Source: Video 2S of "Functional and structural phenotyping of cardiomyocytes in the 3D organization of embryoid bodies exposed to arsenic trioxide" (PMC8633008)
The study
The authors differentiate R1 mouse embryonic stem cells into embryoid bodies containing perinatal-like cardiomyocytes, expose them to 0, 0.1, 0.5 or 1.0 µM arsenic trioxide (ATO) from day 15 to day 18, and measure contraction, sarcomere organization, cell shape and gap junctions.

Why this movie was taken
It is the 0.1 µM ATO example, after 72 h of exposure, in a set with an untreated control and the two higher doses. The legend calls it a video of beating cardiomyocytes. It is a single greyscale view of living, unstained cells in a plated embryoid body, with no fluorescent marker, filmed in a Nikon BioStation IM at 37 °C and 5% CO2 and captured from the screen with Snagit. In such videos 12 points on beating cells were tracked by software. Frame rate and scale are not given; the file has many repeated frames. A blank white rectangle at the right of the first frame is not explained and is absent from the last.

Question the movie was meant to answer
How do the cells move after this exposure, in rhythm, speed and force, compared with untreated cells?

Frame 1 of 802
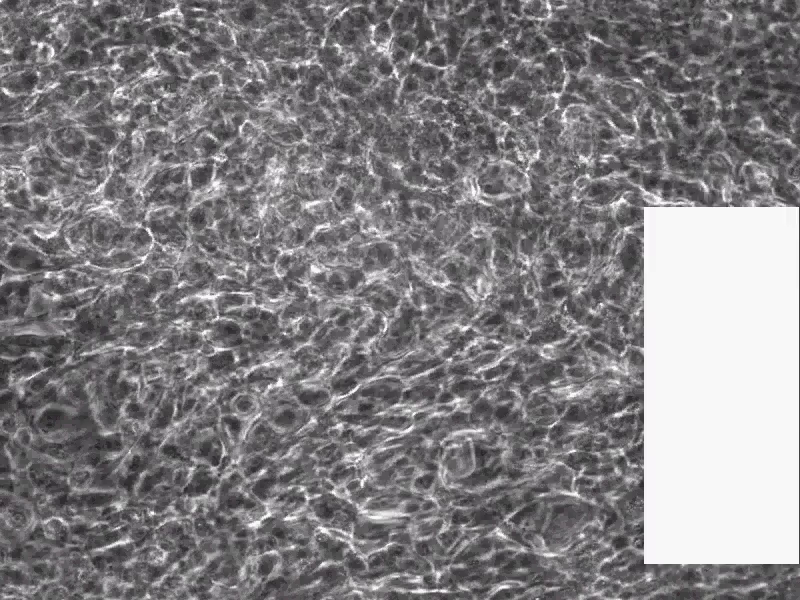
An embryoid body at this stage is a mixed tissue in which cardiomyocytes grow packed among non-muscle cells. In such cultures, immature cardiomyocytes usually pace themselves: membrane currents and calcium release from the sarcoplasmic reticulum bring the cell to threshold, calcium enters and triggers further release, and calcium on troponin lets myosin pull on actin until SERCA and the sodium-calcium exchanger clear it. Gap junctions pass the excitation on, so neighbours contract together and drag passive cells with them.

Arsenic trioxide could disturb several of these steps. In other work it reduces hERG potassium current, which delays repolarization, alters calcium handling and causes oxidative stress. The movie asks whether 72 h at the lowest dose, 0.1 µM, changes rhythm, speed or force.

The tissue is still a dense, continuous sheet, with compact, rounded to polygonal cells in much of it and elongated cells lying roughly parallel in the lower part, where pull could be directional. Without widespread rounding, blebbing or gaps, I see no sign of gross cell death, though the blank rectangle hides some cells. Unstained contrast cannot identify the cardiomyocytes or their sarcomeres, and one still cannot tell contraction from rest; displacement in later frames must show which cells are beating or being pulled.

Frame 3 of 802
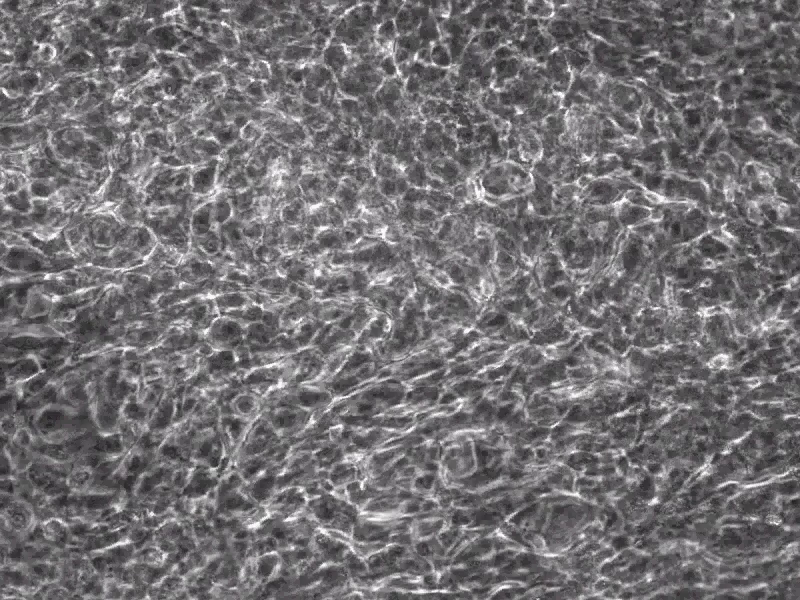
Part of the sheet has moved as a group, as expected if beating cardiomyocytes are pulling on coupled neighbours. Compact cells across the upper and middle tissue shift by a fraction of a cell width. The curved border near the left edge and the long cell border in the upper right are both displaced the same way, and some outlines sharpen or fade, probably because cells also move in depth or thicken as they shorten. The elongated cells below, including the large oval cell, stay almost still, so stage drift is unlikely. The parallel cells I singled out for directional pull are therefore not the ones moving most here; they may be passive, anchored or between beats.

Two positions cannot separate shortening from relaxation, or give rhythm or an arsenic effect. The formerly hidden region is also continuous tissue, with a few small bright round bodies but no gaps or widespread cell death.

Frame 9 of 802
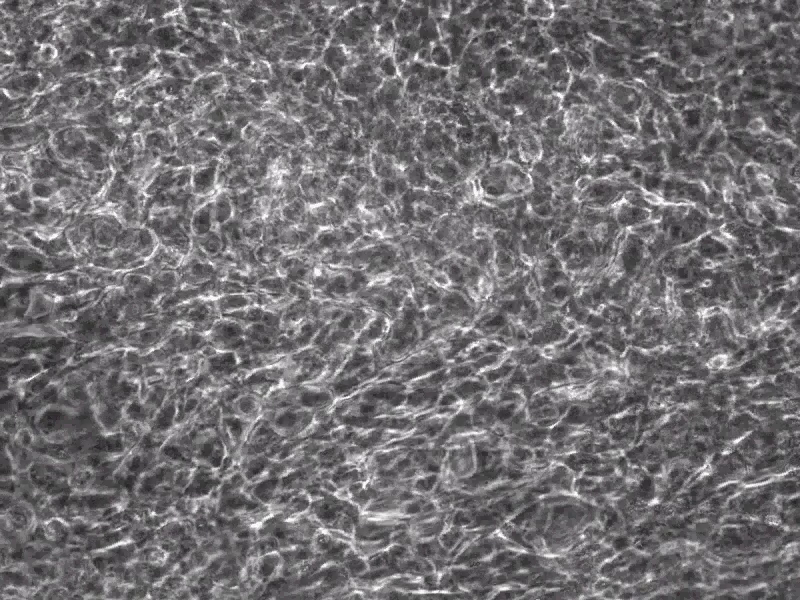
A new pull begins, and it starts low in the sheet: cardiomyocytes in or beside the aligned band have probably begun to shorten and are drawing tissue in from both sides. After frames in which nothing moves, the cells under and around the aligned band, including the rounded cell and the smaller oval cell, shift slightly away from the left edge. The curved border near that edge follows them, while the ringed oval cell and the long border in the upper right shift a little the other way. The sheet is converging rather than sliding, so this is local contraction and not stage drift.

The long oblique border becomes straighter and more continuous, the rounded cell beneath it gains a clear outline and the smaller oval cell loses part of its rim, probably because these cells also thicken or tilt as they are pulled. Tissue at the upper edge and the large oval cell below have hardly moved.

The parallel cells that seemed still earlier therefore move first here, though whether they contract or are dragged remains open. Repeated frames prevent the preceding hold from being timed, and no arsenic effect can be inferred.

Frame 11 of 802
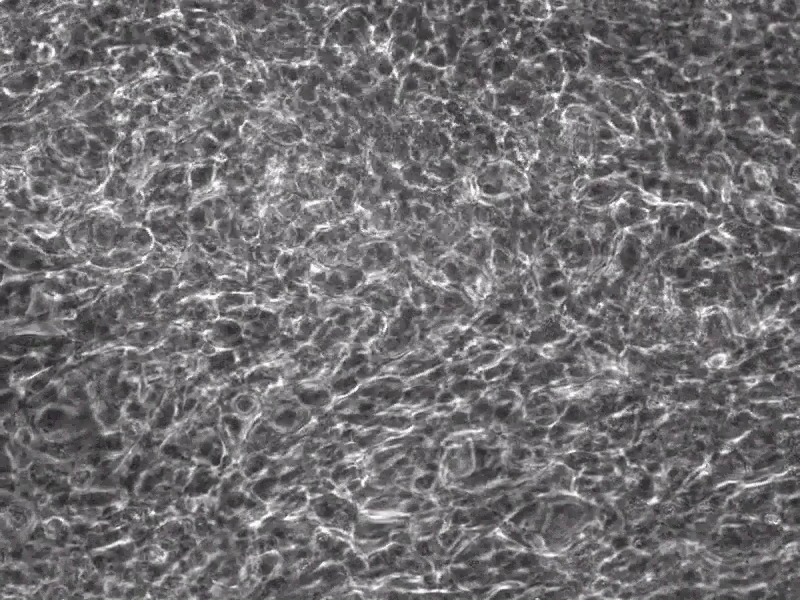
The contraction has moved up through the sheet and is probably near its peak: the upper and central tissue is now pulled together toward the left edge by a fraction of a cell width, the largest displacement so far. The ringed oval cell and the cells near the upper edge move furthest. The curved border, the aligned cells and the rounded cell, which had been drawn away from the left edge, now swing back toward it and upward. The far right moves less and the large oval cell below hardly moves, so the sheet is shearing against anchored or passive regions rather than drifting.

The lower tissue was pulled in first and is already yielding while the upper tissue is still gathering. Cardiomyocytes in different parts of the sheet therefore probably shorten one after another, as they would if excitation spread from cell to cell through gap junctions, or if stiffer regions simply followed later.

Within the aligned band, the long oblique border has broken into shorter, bent segments and the smaller oval cell shows more of its rim, probably because cells tilt and change height. The rate and any arsenic effect remain unresolved.

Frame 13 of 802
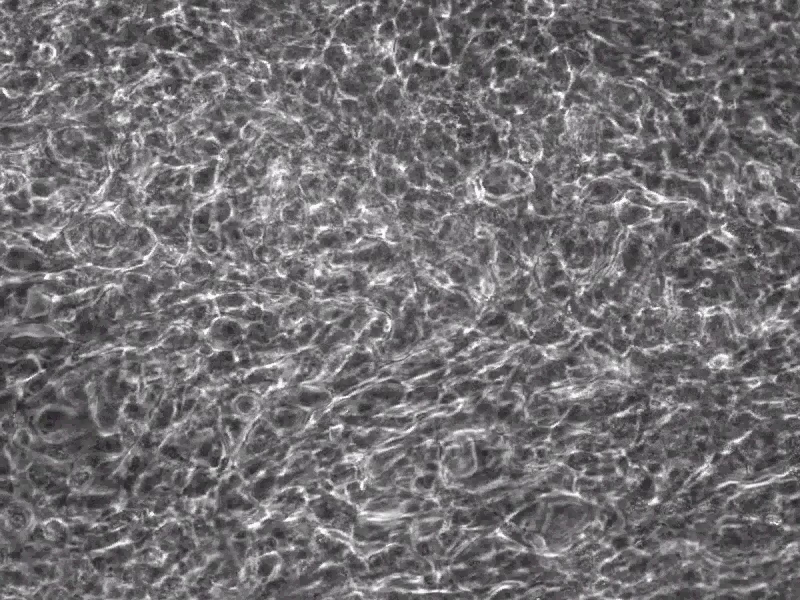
The cardiomyocytes have let go and the sheet has recoiled. The ringed oval cell and the upper and central cells swing back away from the left edge by a fraction of a cell width, with the curved border and the long upper-right border returning less far, and all of them regain the positions they held before the beat began. The large oval cell below again stays put.

In the aligned band, the oblique border is long and continuous again and the hooked border above it is clear. The smaller oval and rounded cells are back in their pre-beat places, without the inward shift of the beat's onset. Such an exact return favours elastic recoil of stretched neighbours and matrix over migration or lasting rearrangement.

Because this is the configuration the tissue held still before the pull, it is probably relaxation, and the excursion toward the left edge shortening. The whole contraction came and went within a few frames, but repeated frames prevent any reading of speed. Coordinated contraction and relaxation persist at 0.1 µM; whether they are slowed or weakened cannot be told here.

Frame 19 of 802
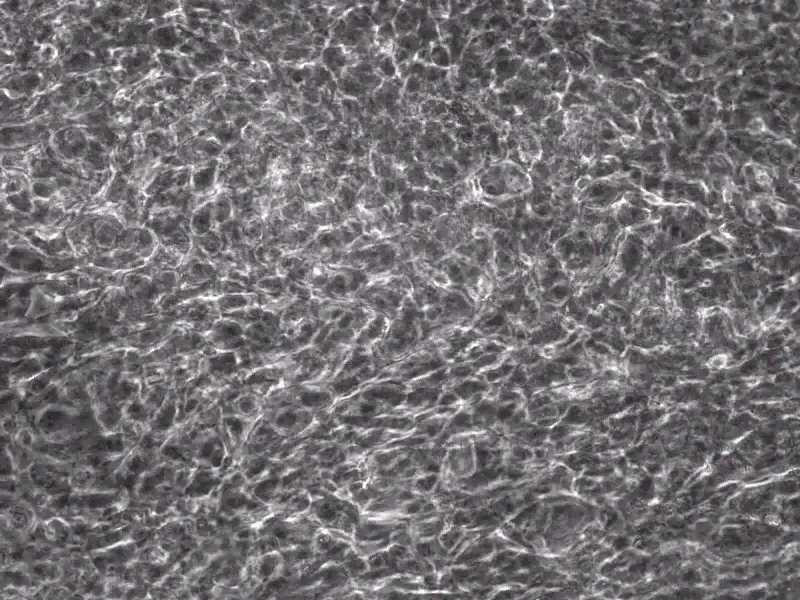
The next beat is beginning, and it starts the same way as the last one. After a hold at rest, the rounded cell, the smaller oval cell and the tissue under the aligned band shift away from the left edge, and the curved border follows. The ringed oval cell and the upper-right border are drawn a little the other way. The tissue near the upper edge and the large oval cell below have barely moved, so the pull is still gathering low in the sheet.

The long oblique border remains continuous, the rounded cell beneath it gains a clearer rim and dark centre, and the smaller oval cell loses its bright upper edge, as they did at the onset of the previous beat. The repeat makes a focus change an unlikely cause.

The sheet is therefore not switching between two positions but following a sequence: an inward pull low down, a larger pull of the upper tissue toward the left edge, then recoil. A repeatable order suggests that excitation reaches the cardiomyocytes along a fixed path, or that their attachments differ from place to place. Any arsenic effect remains unresolved.

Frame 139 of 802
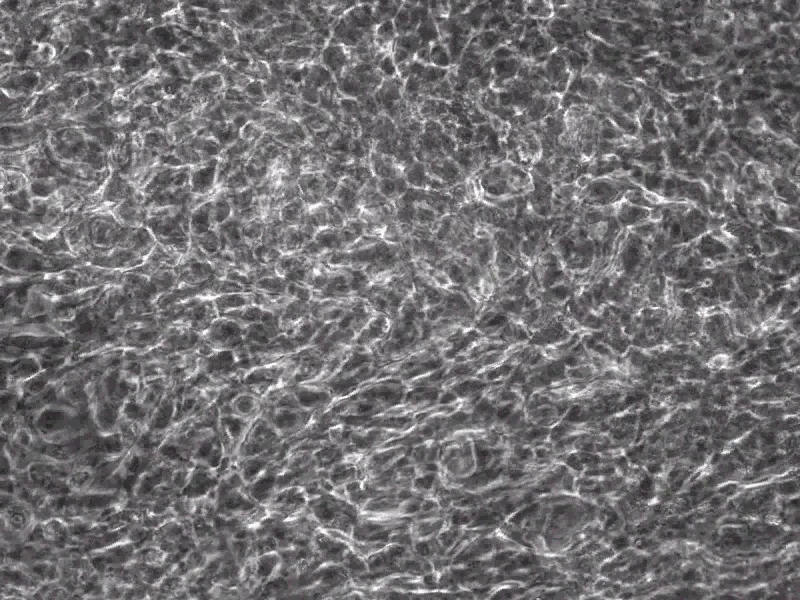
The cardiomyocytes have kept beating through about fifteen further cycles, and the tissue has settled into no new arrangement. In the latest beat it passes again through the converging onset seen at the last note and is now almost back at rest, with the ringed oval cell still slightly toward the left edge. The rounded cell beside the aligned band has lost some of its clear rim and the smaller oval cell has regained its bright upper edge, as both do within each beat.

The ringed oval cell, the large oval cell below and the long oblique border keep their places and neighbours. The sheet therefore behaves elastically: repeated pulling has not visibly torn contacts, rounded cells up or displaced them. Continued beating implies that excitation and calcium cycling still work after 0.1 µM arsenic trioxide, with coupling probably spreading the pull, though passive dragging contributes.

Excursions recur about every nine movie frames, with no beat missing, which suggests a regular pacemaker. Repeated frames and the unknown frame rate prevent conversion to a beat rate, and subtle arsenic effects need the untreated control.

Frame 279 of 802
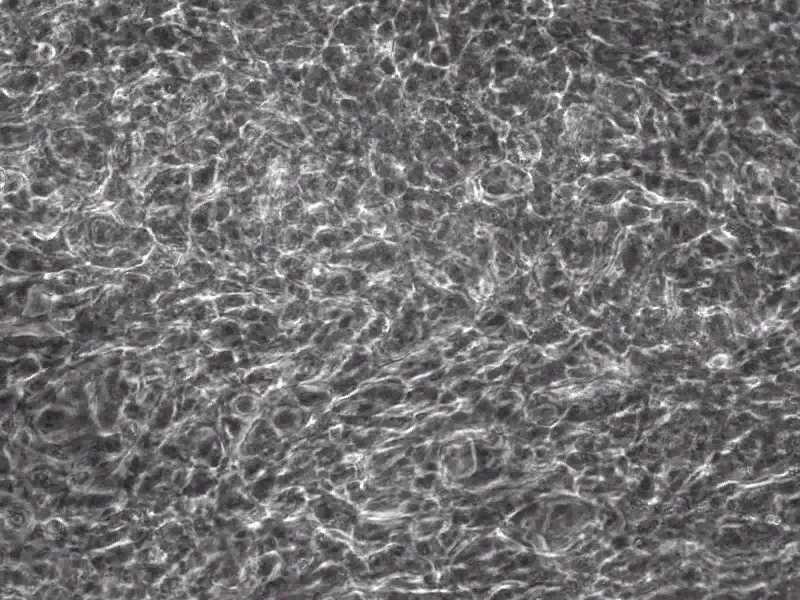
The cardiomyocytes are still driving the same reversible deformation many cycles later, and the tissue has not visibly remodelled. The ringed oval cell, the curved border near the left edge, the long oblique border and the large oval cell keep their places and neighbours. The rounded cell beside the aligned band is clearer now, but its rim comes and goes within a beat.

The beat phase is now easier to guess. In the latest cycle, the central cells mostly hold one configuration, with the hooked border visible above the aligned band. They shift briefly toward the left edge, losing that hook, then return. The held state is probably relaxation and the leftward excursion shortening, so the swing back I left open earlier was probably relaxation. Repeated frames could distort these durations.

Sustained, recoverable beating suggests that calcium is still being released and cleared each cycle after 0.1 µM arsenic trioxide, without visible loss of attachment. It does not exclude slower or weaker contraction than in controls.

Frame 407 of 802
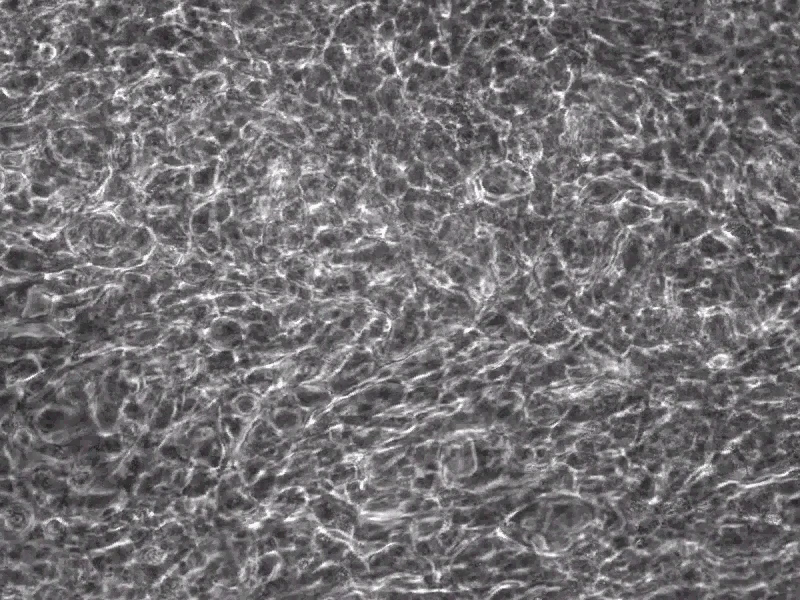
The cardiomyocytes are still pulling the sheet through the same recoverable deformation, and the tissue has not visibly remodelled. The ringed oval cell, curved border and large oval cell keep their places and neighbours; small differences in the central outlines and in the rounded cell's rim fall within the changes of a single beat.

In the latest cycle, the central cells again hold one configuration for most of the time, shift briefly toward the left edge while the long oblique border breaks up, then return. This repeat supports my guess that the held state is relaxation and the excursion shortening. The hooked border remains recognisable this time, so its loss is not a reliable sign of shortening.

Excursions have continued at every eight to nine frames without a gap, as expected from a regular pacemaker at 0.1 µM, each contraction followed by elastic recoil. The capture is not replaying the same beats: fine texture in the resting tissue has slowly changed, and a granular body near the right edge has crept slightly toward the upper edge. Sustained beating is therefore real, while any arsenic effect remains unresolved.

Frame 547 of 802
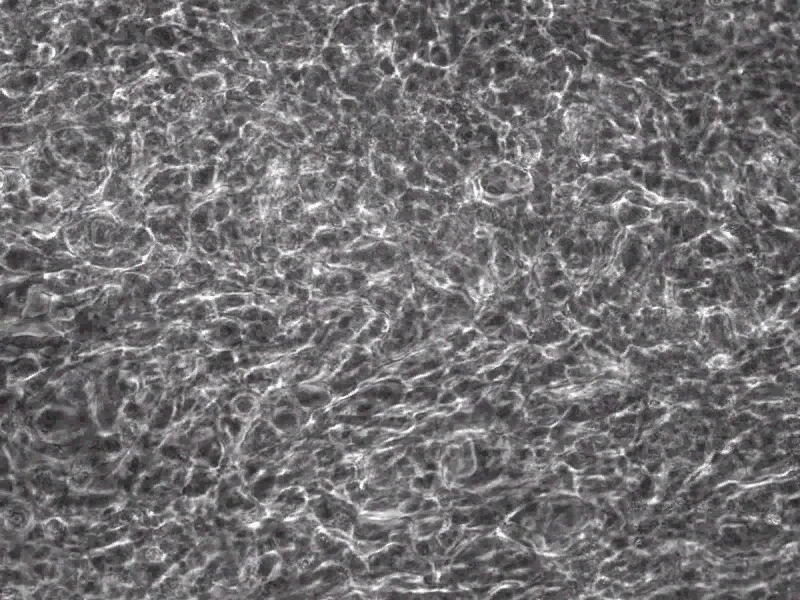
The cardiomyocytes are still deforming the tissue reversibly, with no visible lasting remodelling. The ringed oval cell, curved border, rounded cell and long oblique border keep their places and neighbours, so cell contacts and attachment still appear to withstand the repeated pull.

In the latest cycle, the tissue rests, then converges on the aligned band as at the start of earlier beats: the rounded cell and curved border shift away from the left edge while the upper tissue has scarcely moved. In the next view it is already in late recovery, with the ringed oval cell just slightly toward the left edge. The large excursion between these two states is not shown, most simply because peak shortening fell between captured frames.

The onset and recovery match those of full beats, so there is no sign that this beat was weaker or failed to spread. Small excursions through this stretch keep the usual spacing of eight to nine frames, as expected if the pacemaker is firing regularly and only the captured phase differs. The large oval cell has a weaker rim but has not moved, probably because it tilts or changes height slightly.

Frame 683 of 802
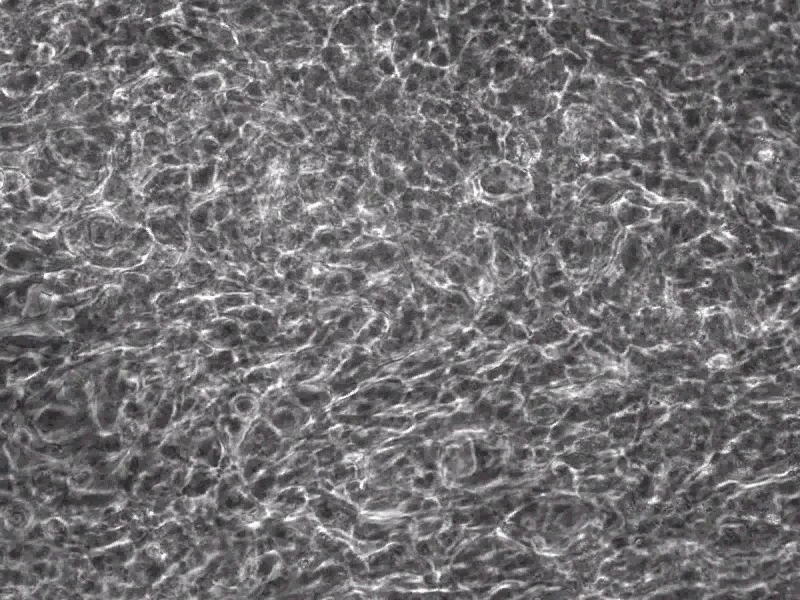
The cardiomyocytes are still deforming the sheet elastically. In the latest cycle the upper and central cells begin displaced toward the left edge, with the oblique border broken up, return in one step, then hold at rest. The full excursion is thus back in view with its usual size, which fits the earlier small ones being beats whose peak was not captured.

By the end the next beat has already passed its peak: the ringed oval cell and upper cells are again slightly toward the left edge while the aligned band is almost back in place, and its borders look softer. This is mid-recovery, when the upper tissue is the last to let go. Eight frames do not return the tissue to the same state because the beats are spaced slightly more than eight frames apart, so the phase seen keeps shifting even though the rhythm is even.

Neighbours remain in place, so contacts appear to hold. The granular body near the right edge has become compact and bright and has crept toward the upper edge by most of a small cell's width since the start. It may be a migrating, rounding or loose cell; a single body says nothing about arsenic toxicity.

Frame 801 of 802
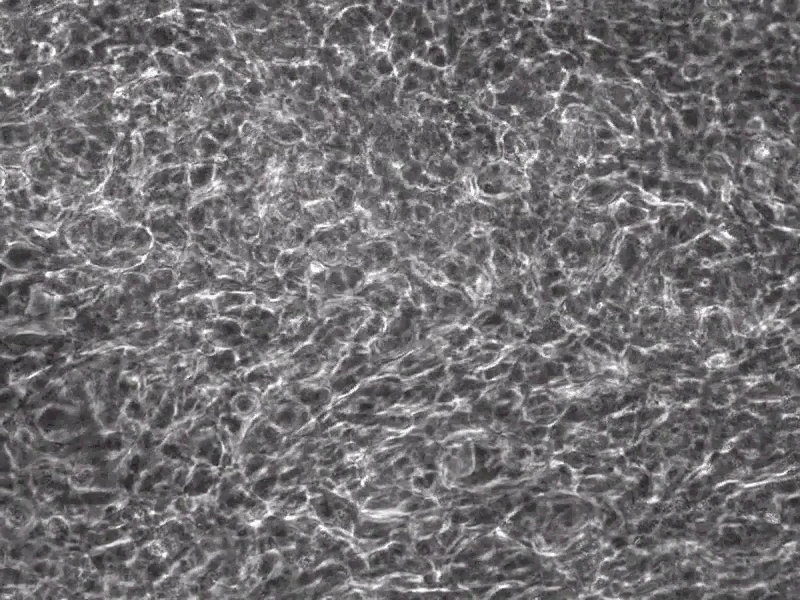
The cardiomyocytes are still contracting at the end of the movie, which stops at or near the peak of a beat. After a hold at rest, the tissue first converges on the aligned band, the rounded cell and curved border shifting away from the left edge. Then the upper and central cells are pulled toward that edge by a fraction of a cell width. The ringed oval cell and the cells near the upper edge move furthest, the curved border reverses, and the oblique border becomes fainter and more broken as cells probably tilt and thicken. The large oval cell below hardly moves.

The order and size of this movement match the first beats. The same lower tissue is drawn in first and the same upper tissue last, so neither the path of the contraction nor its reach has visibly changed over some ninety beats.

The main landmarks keep their neighbours, so the tissue has withstood repeated pulling without visible tearing or widespread cell rounding. Beating therefore persists after 72 h at 0.1 µM arsenic trioxide, but only a control and true timing could reveal altered rhythm, speed or force.

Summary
In beating embryoid-body tissue, cardiomyocytes excite themselves, release calcium and shorten. Gap junctions usually spread the excitation, while adhesions drag passive neighbours. Here every beat follows one closed sequence. Tissue around and below the aligned band converges first (frames 9, 19, 799). The upper and central sheet is then pulled a fraction of a cell width toward the left edge (frames 11, 801; frame 1 is also contracted). The lower tissue yields before the upper, and the sheet recoils to the position it held before (frame 13). Frames 139, 279, 547 and 683 are stages of recovery and frame 407 is at rest.

About 93 excursions occur, roughly one every 8.7 frames, each lasting about three frames. Outside the beats the tissue is still, so the held state is relaxation. The small excursions between about frames 440 and 570 belong to the same sequence at its start and end, so their peaks fell between captured frames. Main landmarks kept their neighbours, without visible tearing or widespread rounding. Slow changes in the resting tissue exclude a replayed loop. No clock is available, so times are frame numbers only.

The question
Partly. After 72 h at 0.1 µM the tissue still beats, with coordinated, fully recoverable movement throughout, which implies that excitation, calcium cycling and myosin force generation still work. Rhythm can be judged in relative terms: no beat is missing, and spacing stays near 8.5 to 9 frames, with no irregularity beyond the frame sampling. Speed cannot be measured, because a whole contraction occupies only one or two of the frames examined. Force cannot be read from displacement without knowing stiffness.

In the untreated movie excursions come about every 14 frames and the typical peak displacement is larger (about 3.5 against 2.1 pixels). At 0.5 µM the spacing is near 10 frames but less steady, and at 1.0 µM no clear period emerges. These are single bodies with unstated frame rates and scales, so they cannot show that 0.1 µM speeds or weakens the beat. In related work, exposing these cells throughout differentiation to 0.1 µM left beat frequency unchanged but lowered contractility and contraction force (PMC4597215). An even rhythm here fits that result, but does not test the loss of force.

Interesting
First, contraction has a fixed order, from the aligned band upward, and the lower tissue also lets go first. Excitation may start or arrive there first, or that tissue may be softer or less loaded. I am confident in the order, which repeats from the first beats to the last, but not in its cause. Fast calcium or voltage imaging alongside the motion would show whether the electrical wave runs the same way.

Second, the upper sheet moves several pixels while the large oval cell below moves less than one. That cell may be non-muscle or firmly anchored, which would shape how force spreads. I am confident in the mechanical difference, not its cause. Troponin T, connexin 43 and focal-adhesion staining after filming, with traction-force microscopy on compliant gel, would test it.

Third, a granular bright body near the right edge moves about one small cell width toward the upper edge over the movie and becomes brighter, while bordering structures stay put. It could be a migrating cell, a rounding or loose cell, or debris. The motion is fairly certain, its identity is not. A nuclear and membrane stain with timed imaging would tell.

